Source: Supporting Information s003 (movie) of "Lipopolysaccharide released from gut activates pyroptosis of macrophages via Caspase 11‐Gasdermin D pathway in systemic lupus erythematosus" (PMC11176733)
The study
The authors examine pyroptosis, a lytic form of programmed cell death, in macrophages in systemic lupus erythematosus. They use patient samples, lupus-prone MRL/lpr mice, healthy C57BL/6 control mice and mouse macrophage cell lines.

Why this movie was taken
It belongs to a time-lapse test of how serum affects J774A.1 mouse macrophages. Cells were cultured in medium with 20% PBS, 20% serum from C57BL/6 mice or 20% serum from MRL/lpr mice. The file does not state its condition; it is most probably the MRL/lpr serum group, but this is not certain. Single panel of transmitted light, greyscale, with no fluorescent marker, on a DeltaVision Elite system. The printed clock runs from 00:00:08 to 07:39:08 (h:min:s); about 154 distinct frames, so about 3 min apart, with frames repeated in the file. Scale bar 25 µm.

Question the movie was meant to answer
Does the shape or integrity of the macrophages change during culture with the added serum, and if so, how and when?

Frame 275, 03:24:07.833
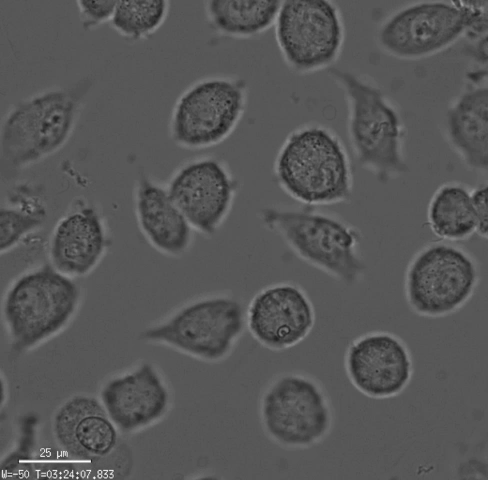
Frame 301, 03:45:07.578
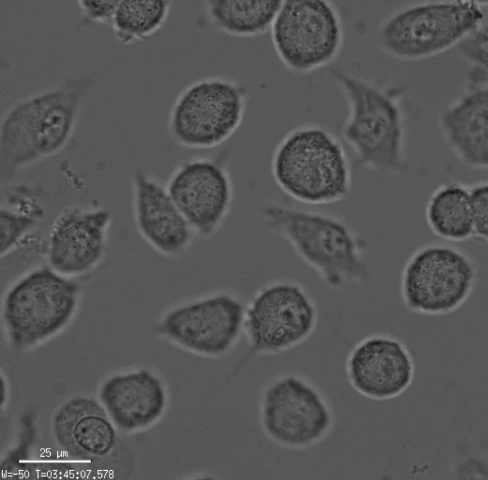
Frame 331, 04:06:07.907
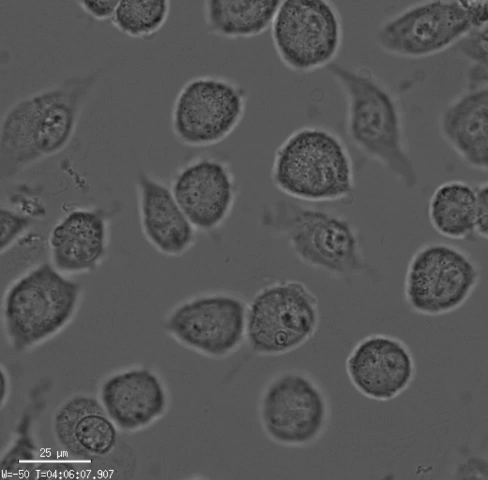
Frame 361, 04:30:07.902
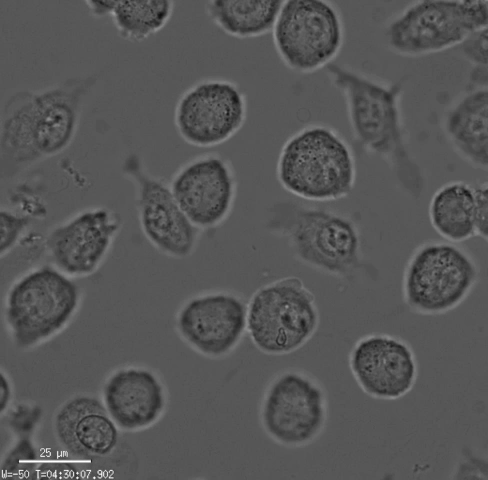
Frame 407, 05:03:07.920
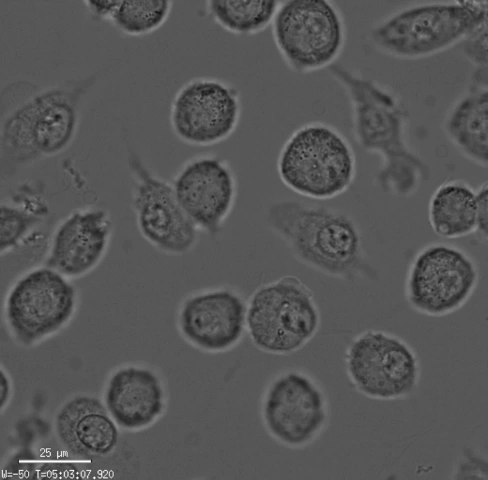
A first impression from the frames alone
Some failing macrophages refill an old process just before or as they pale, then freeze with it extended. Seen: the tapered cell had shortened its original tail by 3:24 to 4:06. By 4:21 a process with a knobbed tip again reaches about where the tail tip stood near 2:00. The body pales over the next minutes and the process then stays put to the end. The central cell fills a process of nearly 20 µm along a strand present from the start at about 3:36 to 3:45, as its edge weakens, and the process then fades. The far-left cell's tail also looks slightly longer after paling. The notes treat these as separate events. Inference: rising internal pressure at the start of swelling, or a last contraction, may push cytoplasm into membrane fibres still stuck to the substrate, which would make refilling an early mechanical sign of failure. Ordinary re-spreading along old adhesion tracks is the main alternative.

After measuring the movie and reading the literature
Some dying macrophages refill an old tail
In three of nine failing macrophages examined in one movie, a tail that had been pulled in, or had thinned to a thread, filled again along its old line around the time the cell turned pale, and all or part of it then stayed fixed; why this happens was not tested.

Not tested, because the movie has no dye, volume, tension or calcium signal: why tails refill, and whether this comes before or after the membrane opens. Neither other movie contains a clear lysis, so the link to death could not be repeated.

Macrophages here slowly round up over hours, drawing in their tails and leaving thin threads. Some then turn pale, with a sharply outlined nucleus, and stop moving. In three of nine failing cells examined, an old tail clearly fills again around that moment.

The tapered cell's tail had shrunk until about 4:00. From 4:06 to 4:30 it grew back by about 7-9 µm with a knobbed tip, to where the tip stood near 2:00. The nucleus cleared and the tail paled 10 to 20 minutes after growth began, and the tail then stayed put. The central cell filled a process about 15 µm long along the line of a thread seen at the start; its halo had begun to fall a few minutes earlier, its first blister came at about 4:00, and only the far part stayed. The far-left tail lengthens by about 7 µm around 3:03 to 3:09, in step with its halo drop. A fourth cell re-lengthens weakly; a fifth is ambiguous; four show no clear refilling.

So the event is real, but 'before paling' holds in one of three cells, and it is not general.

The controls are mixed. Two rounding survivors with traceable tails never reversed by more than 2.6 µm in 21 minutes. A third, spread survivor repeatedly extended and withdrew a knobbed process, as living s002 cells do. The automated trace also gave large advances in two cells hours before they failed, partly false jumps.

I favour passive flow of cytoplasm into attached threads as the membrane begins to fail, at about 40%; ordinary re-spreading and an active calcium-driven protrusion remain serious rivals. The nearest paper, PMC11695261, shows new thin filopodia erupting minutes before pyroptotic rupture. Swelling before rupture and arrest at permeability are also known. What is left as new is re-use of old broad tails, in three cells.

The source paper's passages, Figure 2 and supplement report swelling, rounding and blebbing, not this. It is a modest lead for a dye-entry test, not a sign of death.

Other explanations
(a) Ordinary re-spreading along old tracks, by chance near death: about 30%. For: the upper-right survivor, living s002 cells, large live advances in a check. Against: in the far-left and central cells the filling falls in step with the halo drop, and two rounding survivors never reverse.
(b) Active last protrusion, driven by calcium entry and actin: about 25%. For: pyroptotic macrophages make filopodia minutes before rupture (PMC11695261); the tapered cell's knobbed tip climbs for about 20 min before paling. Against: here the processes are few, broad and on old lines, not a crown of new thin filopodia.
(c) Optical unmasking as the halo weakens, or focus change: about 5%. It may add to the far-left jump, but the central process extends well beyond the halo and the tapered advance precedes paling. The survivor windows show no halo step then. The right-centre window does fall at the same time as the central one; the two windows are adjacent and may share signal.

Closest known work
Nearest: PMC11695261 (opened): GSDMD- and calcium-dependent filopodia erupt minutes before pyroptotic rupture and persist on the corpse. Same: protrusion shortly before failure, kept afterwards. Left as new: re-use of a few old, broad tails along their earlier lines, in 3 cells.
PMC6294780 (opened in passages): macrophage volume rises from about 13 min before rupture; cells stay attached. Similar time scale; no refilled processes in the passages returned.
PMC5682879 (opened in passages): movement stops at membrane permeability, then swelling. Fits the freezing.
PMC8293990 (not opened; abstract opening only): osmotic pressure and cytoskeleton depolymerisation in swelling, blebbing pyroptotic astrocytes. Supports the mechanism in kind.

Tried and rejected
First kymograph axes missed the processes and were redrawn (a check replaced by 14). Debris registration was unreliable because debris changes; a dead cell gave shifts of about 2 px or less over the later movie. Body mean intensity was too weak for timing in the central and right-centre cells, and the halo window failed for the tapered cell because of its neighbour, so its paling is timed by eye. Axes for the partner, top and right-centre cells missed the process and are not counted, which leaves only 3 usable survivors. 'Refilling precedes paling' rejected as a rule: 1 of 3. No blinded or randomised test of coincidence with paling was run.

